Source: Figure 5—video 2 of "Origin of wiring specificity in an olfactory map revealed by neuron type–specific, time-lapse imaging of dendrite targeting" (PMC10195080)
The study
The authors label specific types of olfactory projection neurons (PNs) in the Drosophila pupal brain and follow how their dendrites develop in the antennal lobe, in fixed brains and in live brain explants.

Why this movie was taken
It is one of the tests of the explant culture system. A pupal brain was dissected 24 h after puparium formation (APF) and kept in culture for 8 h under a two-photon microscope at room temperature. Mz19-GAL4 drives a reporter that acj6-FLP switches: DC3/VA1d PNs of the anterodorsal lineage (acj6+) carry a membrane HaloTag with a dye (red); DA1 PNs of the lateral lineage (acj6–) carry membrane mGreenLantern (cyan). Left panel: both channels; middle: red only; right: cyan only. In the opening labels, asterisks mark cell bodies and arrowheads mark dendrites. The methods give z-steps of 4 µm and one stack every 20 min. The printed clock is h:min:s in culture. Scale bar 10 µm.

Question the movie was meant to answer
How do the dendrites of these two PN groups behave in the cultured brain over 8 h, in shape, position and relation to each other?

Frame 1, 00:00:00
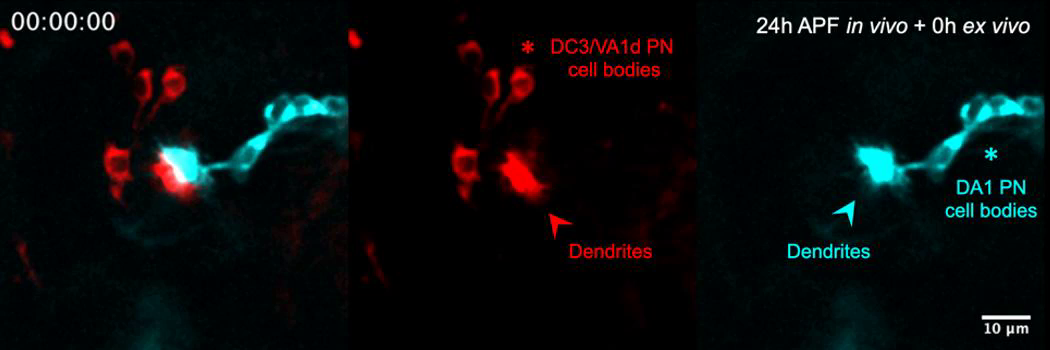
Olfactory projection neurons (PNs) carry odour information from the antennal lobe to higher brain centres, and each type normally confines its dendrites to a particular glomerulus. From other work, PN dendrites form a coarse map before olfactory receptor axons fill the lobe. Neighbouring types then refine it into discrete territories, using lineage-dependent transcription factors such as Acj6 and cell-surface molecules for attraction and repulsion. The adult DA1 glomerulus adjoins VA1d and DC3, so these PNs must sort out a shared border. The experiment asks whether their dendrites keep developing in a brain cut off from the pupa.

At the start of culture, both groups have already sent dendrites to a common region of the lobe. The DA1 somata sit in a lateral row, and their neurites gather into a thin bundle that opens into a dense arbor. The DC3/VA1d somata, outlined by membrane HaloTag around unlabelled nuclei, lie apart on the other side, some extending a neurite. Their arbor presses against DA1's, with both markers present along the contact zone. The groups are therefore close to their targets but not cleanly separated, though coarse 4 µm z-steps could exaggerate the mixing. Fine processes fringe the DA1 arbor, probably exploratory branches.

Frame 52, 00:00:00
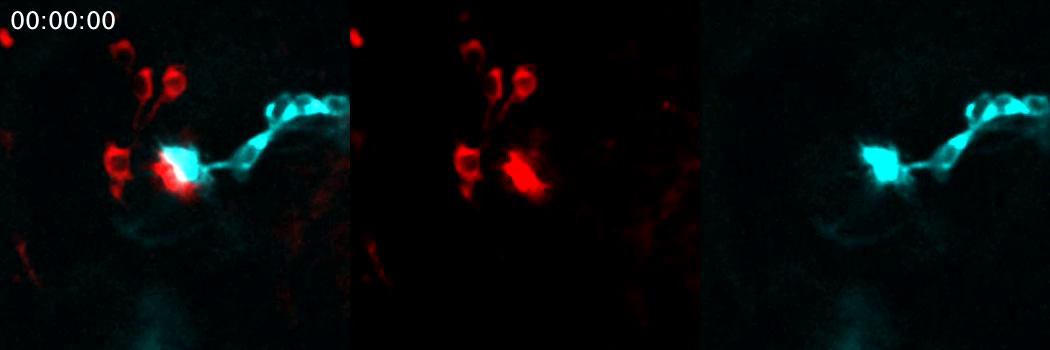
The two PN groups have not changed, because the culture clock still reads zero and this is the same stack without its labels. It therefore says nothing yet about growth, sorting or survival in the explant, but it does set the baseline. Each arbor is a compact ellipse, about 10–11 µm long and 5–7 µm wide. The DA1 and DC3/VA1d dendrites share one oblique contact zone where both markers coincide over about 15 µm², roughly a third of either arbor, and the arbor centres are only about 3 µm apart.

From other work, receptor axons are only beginning to enter the lobe at this age and discrete glomeruli appear around 48 h APF (PMC7870145), so such overlap is not abnormal. DA1 and VA1d dendrites are also known to turn around each other by about 45° between 16 and 30 h APF (PMC7219789). If the groups go on segregating in culture, the shared zone should narrow or the arbors move apart; if they go on rotating, DA1 should shift dorsally around its partner. If the explant only keeps them alive, neither should happen.

A faint mGreenLantern-positive arc also runs through the lobe away from the DA1 arbor. It could be a dim neurite of a labelled neuron or background from the tissue, and one time point cannot tell which.

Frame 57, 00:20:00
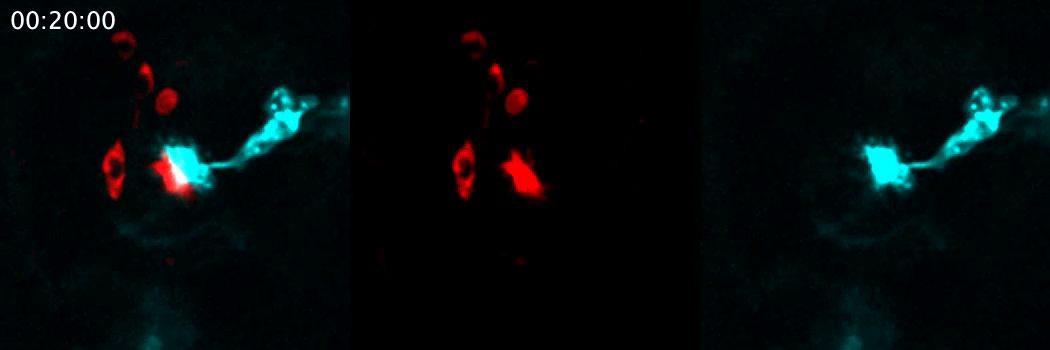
The DA1 and DC3/VA1d dendrites hold their positions through the first 20 minutes in culture, still pressed together along an oblique zone containing both markers. There is no sign yet of segregation. The DA1 arbor's edge looks more ragged, with short processes projecting from its outer side and near the neurite entry. These are probably exploratory branches extending and retracting, as immature dendrites do within minutes, so the arbor can stay put while its tips sample the surroundings.

The cell bodies look more altered than the dendrites. The DA1 somata now appear as a tighter cluster nearer the arbor, some with bright mGreenLantern puncta that may be Golgi or endosomal membrane. In the other group, one soma looks elongated and another has lost its dark nuclear centre. Because both groups changed together, the freshly dissected cell-body layer probably settled, bringing different depths into the sampled planes; active migration is unlikely.

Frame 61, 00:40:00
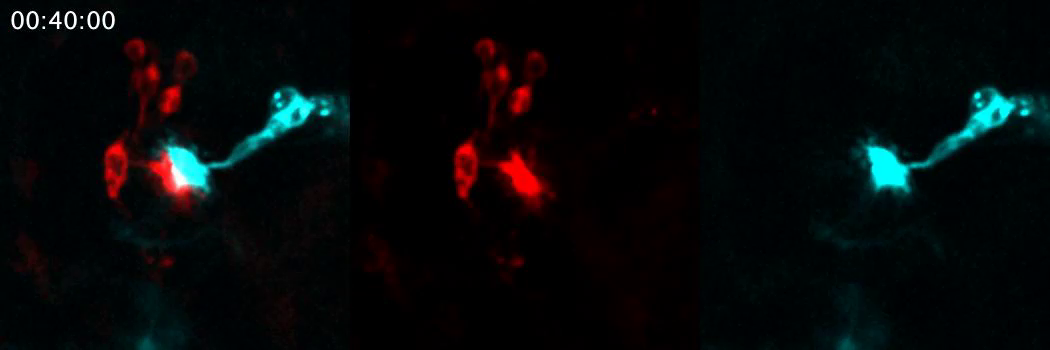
The DA1 and DC3/VA1d dendrites remain locked together, and the zone containing both markers keeps its slant and roughly its width, so 40 minutes in culture have brought no measurable segregation. Change is confined to the arbor edges. The small DA1 lobe beside the neurite entry is no longer distinct, while fine processes still fringe the side facing the DC3/VA1d somata. Probably short branches are being exchanged around a stable core, although the lobe could have left the sampled plane.

The DC3/VA1d wiring is now easier to trace: neurites descend from the dorsal somata, and a thin process enters the arbor from that side, opposite the DA1 entry. These are probably existing neurites rather than new growth, since the HaloTag background also rose. The two lineages therefore reach the shared border from opposite sides.

Somata in both groups again change outline, with some nuclear hollows reappearing, which supports shifting depth over migration.

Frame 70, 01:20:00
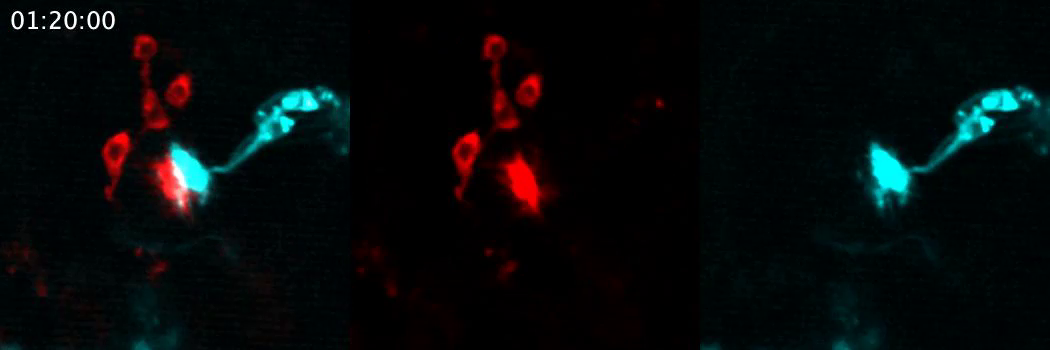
The DA1 and DC3/VA1d dendrites are remodelling together along their shared border, without beginning to separate. Over these 40 minutes both arbors lengthen by roughly half a micrometre to a micrometre, and DA1 puts out short processes at the end away from the somata, where they lie alongside and over the tapering DC3/VA1d tip. The zone containing both markers changes from a wedge to a strip running further along the interface. It becomes slightly longer but keeps its width of just under 3 µm, so its area does not fall, and the arbor centres stay about 3.7 µm apart. Probably DA1 branches are growing along the border into ground the partner also occupies, although a slight tilt of the explant could also draw the strip out.

Such a tilt is plausible because the somata of both groups are rearranged again, and the thin DC3/VA1d process seen entering the arbor has faded from view. The DA1 neurite entry remains intact, so the neurons look structurally healthy.

The faint mGreenLantern arc has kept its course, which favours a real tissue structure over transient noise, though its identity remains uncertain.

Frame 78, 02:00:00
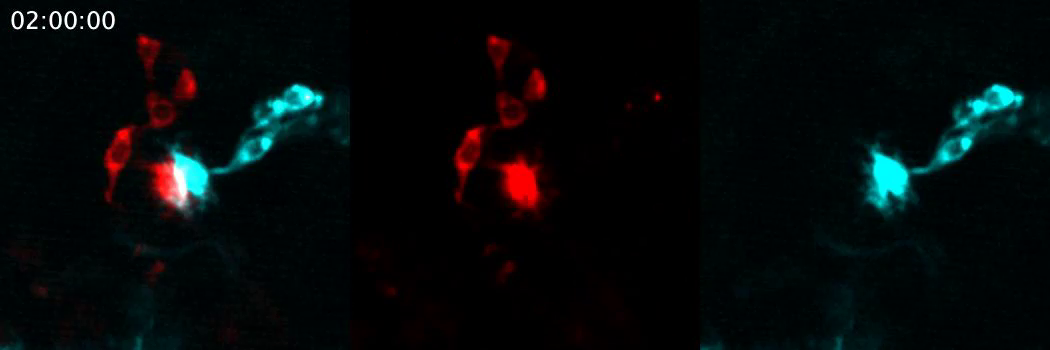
The DA1 and DC3/VA1d dendrites are mixing more: the area containing both markers grows from about 15 to 24 µm² over 40 minutes, until it covers almost half of either arbor. The zone widens to over 3 µm, first at its far end, while the arbor centres stay about 3.5 µm apart. The DC3/VA1d arbor loses its tapered far tip by 01:40 and becomes shorter and rounder, with short spikes on the side away from DA1. By 02:00 those spikes have blurred into a softer fringe. DA1 also comes to lie more squarely beside DC3/VA1d, its centre less far dorsal than before. Probably branches of each group are entering ground the other already holds, although a turning view of the border could add to the apparent overlap.

DA1 dendrites show fine processes at both ends of the arbor, and a thin one present at 01:40 is no longer distinct at 02:00. This fits branches that probe and retract around a stable core.

One DA1 soma with a clear nuclear hollow now lies closer to the arbor along the neurite bundle, while the neurite's entry point stays put. The cell-body layer is probably still shifting, with the dendrites anchored in the neuropil.

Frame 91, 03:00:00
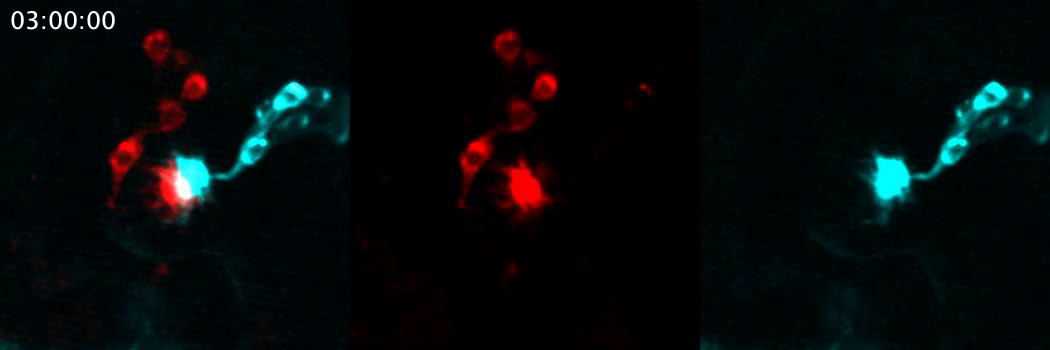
The DA1 and DC3/VA1d dendrites are becoming more compact at the core while staying interlocked. The DA1 arbor goes from an elongated, ragged shape to a rounder mass. The zone containing both markers shortens from about 10 to 7 µm but stays as wide, ending as a broad patch near the middle of the border. Overlap falls only by about a fifth, so after three hours the two groups have still not sorted. Probably, branches at the ends of the border are withdrawn while those near the centre persist, although a change in the border's angle could also produce a shorter patch.

The edges stay active. A DA1 process pointing toward the DC3/VA1d somata stands out at 02:20, shortens by 02:40 and is nearly gone at 03:00, consistent with retraction within tens of minutes. A second, thin process leaves DA1 below the neurite entry at 02:40 and is not distinct at 03:00. From 02:20 a DA1 strand also runs out beneath the DC3/VA1d arbor, on the side away from the somata. DC3/VA1d dendrites still bear fine spikes away from DA1, so exploration continues outside the partner's territory.

The DC3/VA1d somata look rounder and a dim extra profile appears among them, again fitting shifting depth. The DA1 neurite remains continuous, with no beading.

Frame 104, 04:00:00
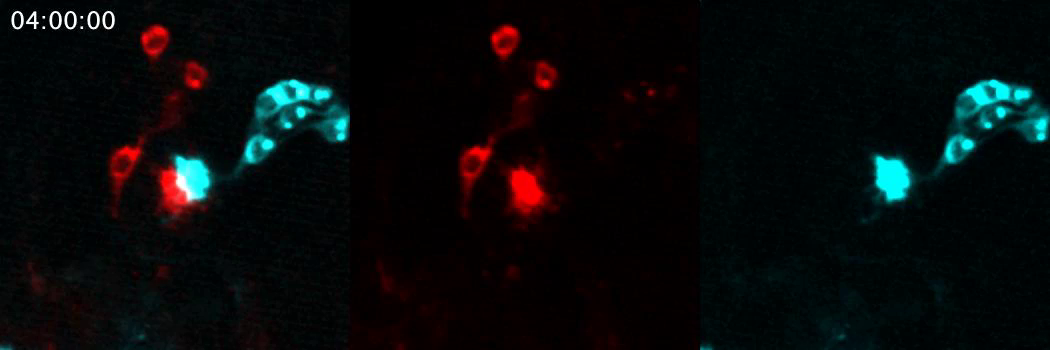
The DA1 and DC3/VA1d dendrites begin to draw apart while their edges keep exploring. The zone containing both markers shrinks from about 19 to 12 µm² by 03:40, narrowing from 3.5 to 2.4 µm, and stays there at 04:00. Over the same hour the arbor centres move from about 3.8 to 4.3 µm apart. Both arbors keep their size and brightness, so loss of signal does not explain it. Probably branches in the partner's territory are being withdrawn, though the groups still touch and overlap.

By 03:20 a thin DA1 process leaves the arbor just below the neurite entry, and by 03:40 it is straighter and reaches about 11 µm from the entry, slightly more than one arbor length. This is probably a dendritic branch sampling territory away from DC3/VA1d, although a length of axon coming into view could look similar. By 04:00 it is gone. A separate DA1 strand, running beneath the DC3/VA1d arbor, is present throughout and still visible at 04:00.

The loss of the long process cannot be read simply as retraction. At 04:00 the DA1 neurite entry also dims, the faint arc nearly vanishes and extra DA1 somata with bright puncta appear, so a different depth is probably being sampled. The arbor remains bright and compact, which argues against neurite degeneration.

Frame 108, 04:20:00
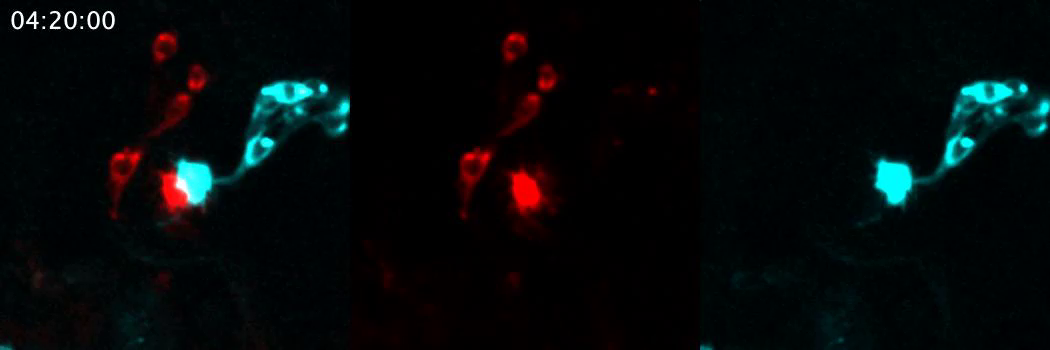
The DA1 neurons are structurally intact, and their arbor stays put against DC3/VA1d. The DA1 neurite is again a bright, continuous thread from the somata into the arbor, the faint arc through the lobe returns, and several extra DA1 somata drop out of view. Their joint reversal within 20 minutes supports a shift in sampled depth at 04:00, not neurite damage or cell movement. A tapered DC3/VA1d soma with its neurite also becomes distinct again.

The long DA1 process below the neurite entry does not come back with the neurite: only a short stub is seen there. Retraction after 03:40 is therefore more likely than before, although a thin branch can lie at a depth of its own. The other DA1 strand, beneath the DC3/VA1d arbor, is still present and so outlasts the depth change.

The DA1 edge looks smoother, and DC3/VA1d dendrites keep a short fringe. The zone containing both markers shrinks a little further, to about 10 µm², the smallest so far and less than at the start of culture. The reduced overlap has thus outlasted the depth change, but one interval cannot establish sorting.

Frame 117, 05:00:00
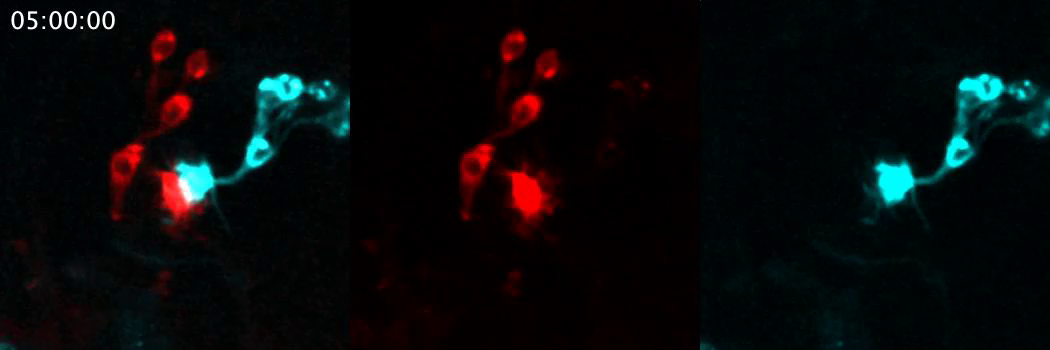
The DA1 neurons again extend a long exploratory branch while their main arbor stays anchored. A thin process beside the neurite entry, only a stub at 04:20, reaches about 9 µm by 04:40 and is brighter and 10–11 µm long by 05:00. It leaves the arbor where the long process stood at 03:40, so a branch has probably regrown there, or the same one has come back into view. Most of the gain falls in the first 20 minutes and only 1–2 µm in the second. The neurite beside it stays equally clear, which favours growth, probably driven by actin and microtubules at the tip. The opposite edge of DA1 also becomes spikier, and short branches surround the strand beneath the DC3/VA1d arbor.

DC3/VA1d dendrites are active too: their fringe lengthens, with spikes reaching along the DA1 border, and a point forms toward their own somata. The zone containing both markers recovers only from about 10 to 13 µm², still near half its extent at 02:00, and the arbor centres do not come closer. Both groups are therefore sampling widely without returning to their earlier mixing.

Neurites from the upper DC3/VA1d somata are easier to see, more likely through a change in sampled depth than new growth.

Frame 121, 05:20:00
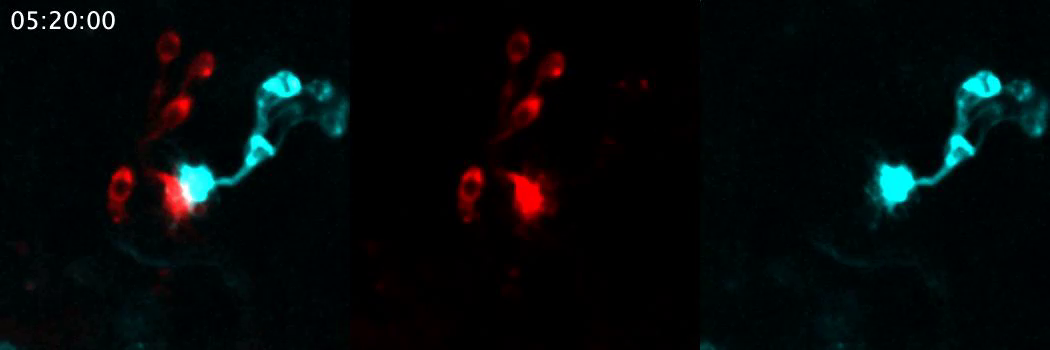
The long DA1 branch beside the neurite entry disappears: over an arbor length at 05:00, it is at most a faint stub 20 minutes later. The DA1 neurons may have withdrawn it, since the neurite beside it is still bright and a general loss of signal is unlikely. However, the sampled depth has also changed. The lower DC3/VA1d soma goes from a tapered profile to a detached oval, and the lobe's faint arc is clearer, so the branch may simply have left view. DA1 dendrites keep a fringe of short, fine processes on the side facing DC3/VA1d, some overlying that arbor, so local exploration goes on, but it has not clearly increased as the long branch was lost.

DC3/VA1d dendrites keep their place, with a less extensive fringe. The point toward their somata now lines up with faint neurites descending from the upper cells, so it is more likely where the neurites enter than a new dendritic point.

The zone containing both markers persists along the border and is slightly smaller than 20 minutes earlier, about 12 µm², with the arbor centres still about 4.5 µm apart. The groups stay partly drawn apart but far from separate.

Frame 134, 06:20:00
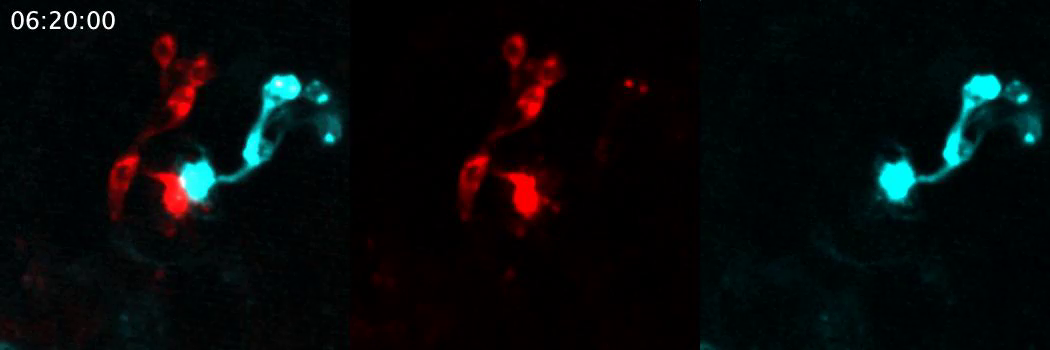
The DA1 and DC3/VA1d dendrites are drawing back from each other's territory while still touching. The zone containing both markers shrinks at every step of the hour, from about 12 to 5 µm², and ends as a thin, patchy edge. The arbor centres move from about 4.5 to 5.4 µm apart. Both arbors keep their area and brightness, so fading of a marker cannot explain the loss. DA1 signal lying over the DC3/VA1d arbor falls by about half. Probably, intermingled branches are being withdrawn, perhaps through contact repulsion or preference for their own type. In other PN types, mutual repulsion between Teneurin-m and Capricious segregates dendrites (PMC13148107), but nothing here reports which molecules act. The overlap is now a third of that at the start and the lowest yet, so a net separation is under way, although a turning border could exaggerate it.

Exploration continues: a thin DA1 process appears beside the neurite entry at 05:40, fades by 06:00 and is no longer distinct at 06:20. Other fine processes remain on the side toward the DC3/VA1d somata.

The lower DC3/VA1d soma becomes a tapered profile whose tip meets the neurites from the upper cells. They probably join a common lineage bundle that a depth shift has brought into view; new outgrowth is less likely.

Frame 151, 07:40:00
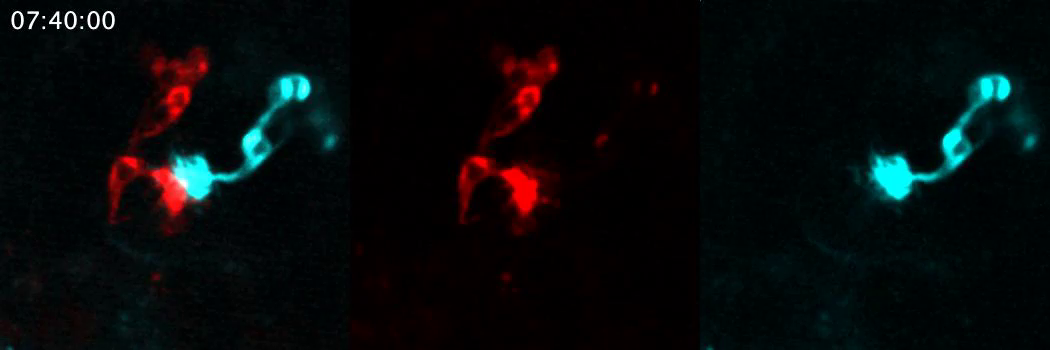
The DA1 and DC3/VA1d dendrites stay largely apart, with a small return of mixing at their border. The edge containing both markers thickens by 07:00, is slightly smaller at 07:20 and reaches about 7 µm² at 07:40, against 5 µm² at 06:20 and 15 µm² at the start. The arbor centres remain more than 5 µm apart. A few branches are therefore probably crossing again, but the main withdrawal has held for over an hour. A tilting border could contribute to the small rise.

DA1 dendrites are exploring strongly: their rounded arbor roughens from 06:40, and by 07:40 carries a dense crown of short processes toward the DC3/VA1d somata. On the opposite side, a thin branch beside the neurite entry appears at 06:40, lengthens from about 7 to 9 µm by 07:20 and is only a stub at 07:40. Short processes were already gathering while the long branch was present, so the two kinds of exploration overlap in time. The DC3/VA1d arbor also frays at its edge.

HaloTag-labelled membrane now arches more clearly from the lower soma into the DC3/VA1d arbor, probably an existing neurite coming into view. DA1 somata change outline, but their neurite stays continuous, so the neurons look healthy near the end of culture.

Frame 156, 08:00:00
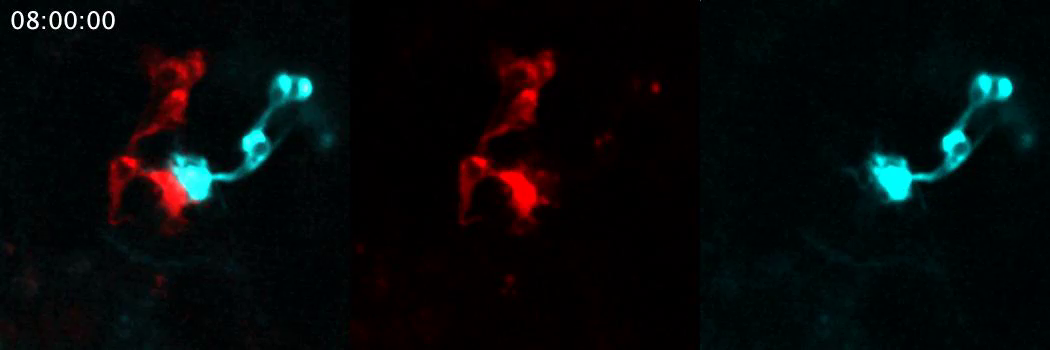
The DA1 and DC3/VA1d dendrites end the culture still in contact but with less overlap than at any earlier time. The strip containing both markers at 07:40 shrinks to a thin pale edge of about 3 µm² within 20 minutes, although both arbors stay bright. DA1's dense crown of short processes becomes a few thicker projections above a compact core, so some fine branches have probably bundled together or withdrawn. Faint DA1 strands still cross the DC3/VA1d side, and a thin branch beside the neurite entry becomes clearer, so exploration has not stopped.

A depth change may contribute to this last step, since somata in both groups alter outline, the lobe's faint arc sharpens and one lateral DA1 soma dims.

Over 8 h, the edges repeatedly extend and retract while the two arbors move apart: their centres go from about 3 to over 5 µm, and the overlap, after rising to 24 µm² at 02:00, falls well below its starting 15 µm² with only small rebounds. Each arbor keeps its size, so they have shifted or withdrawn branches from the border, not shrunk. DA1 ends about as far dorsolateral of DC3/VA1d as it began, so the rotation known at this age in intact pupae is not evident here. The explant therefore supports live, motile dendrites with intact DA1 neurites and probably partial segregation, still incomplete at the end.

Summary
Olfactory PNs send dendrites into the antennal lobe, where neighbouring types must sort into separate territories. Other work implicates transcription factors such as Acj6 and cell-surface cues; receptor axons begin to enter at about 24 h APF and discrete glomeruli appear around 48 h (PMC7870145). Here DA1 dendrites enter from the lateral side and DC3/VA1d dendrites from the opposite side, meeting at a shared border. At 00:00 both markers coincide over about 15 µm², a third of either arbor. The groups first mix more, reaching about 24 µm² at 02:00. They then draw apart, to about 12 µm² at 04:00, 5 µm² at 06:20 and 3 µm² at 08:00, with small rebounds at 05:00 (13 µm²) and 07:00–07:40 (6–7 µm²). Over 8 h the arbor centres go from about 3 to over 5 µm apart, while each arbor keeps its size and they stay in contact. DA1 repeatedly shows a thin branch beside its neurite entry, up to 11 µm long, and keeps a second strand beneath the DC3/VA1d arbor for hours. Somata repeatedly change outline, probably because the sampled depth shifts. The DA1 neurite dims only at 04:00 and recovers, so the neurons look intact.

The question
The movie answers this in part. Shape: both arbors stay compact while their edges remodel within 20–40 minutes, and DA1 changes from elongated to rounder (01:20–03:00). Position: both remain in the same part of the lobe, and DA1 lies dorsolateral to DC3/VA1d at the start and the end. Relation: after an early rise in mixing, overlap falls to about a fifth of its starting area and the centres separate by about 2 µm. Changes in arbor size or brightness do not explain this, and the two markers stay in register, so partial segregation in culture is the best reading. It is not proof of lasting separation: the arbors still touch, faint DA1 strands cross the DC3/VA1d side at 08:00, and tilt or 4 µm z-steps could alter apparent overlap. DC3 and VA1d share one marker, so the movie cannot say which of them moved. One explant, without an age-matched intact brain, cannot show that sorting is normal.

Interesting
1. A thin DA1 branch keeps appearing beside the neurite entry (02:40, 03:20–03:40, 04:40–05:00, 05:40, 06:40–07:20, 08:00) and is missing or a stub between. This could be a preferred initiation site, or one branch changing depth. Confidence: moderate. Test: sparse single-cell labelling, finer z-steps and one-minute imaging, with an actin reporter.

2. The groups mix before they separate, and the later rebounds get smaller. Sorting may need an exploratory phase of contact, followed by more branch withdrawals than re-entries. In other PN types, repulsion between Teneurin-m and Capricious segregates dendrites (PMC13148107); nothing here shows which cue acts. Confidence: low to moderate, given one explant and shifting depth. Test: measure 3D overlap in many drift-corrected explants, then remove candidate repulsive or adhesive molecules from one group.

3. In intact pupae DA1 and VA1d dendrites rotate about 45° around each other between 16 and 30 h APF, guided by Wnt5 and requiring Vang in receptor neurons (PMC7219789). Here the direction from DC3/VA1d to DA1 dips by about 20° by 02:00 and returns, with no net rotation. Rotation may have been nearly complete, may be slow at room temperature or may fail if receptor axons are cut off, or DC3 may mask it. Confidence: low. Test: label VA1d alone, and compare explants with and without attached antennae against fixed brains of the same age.

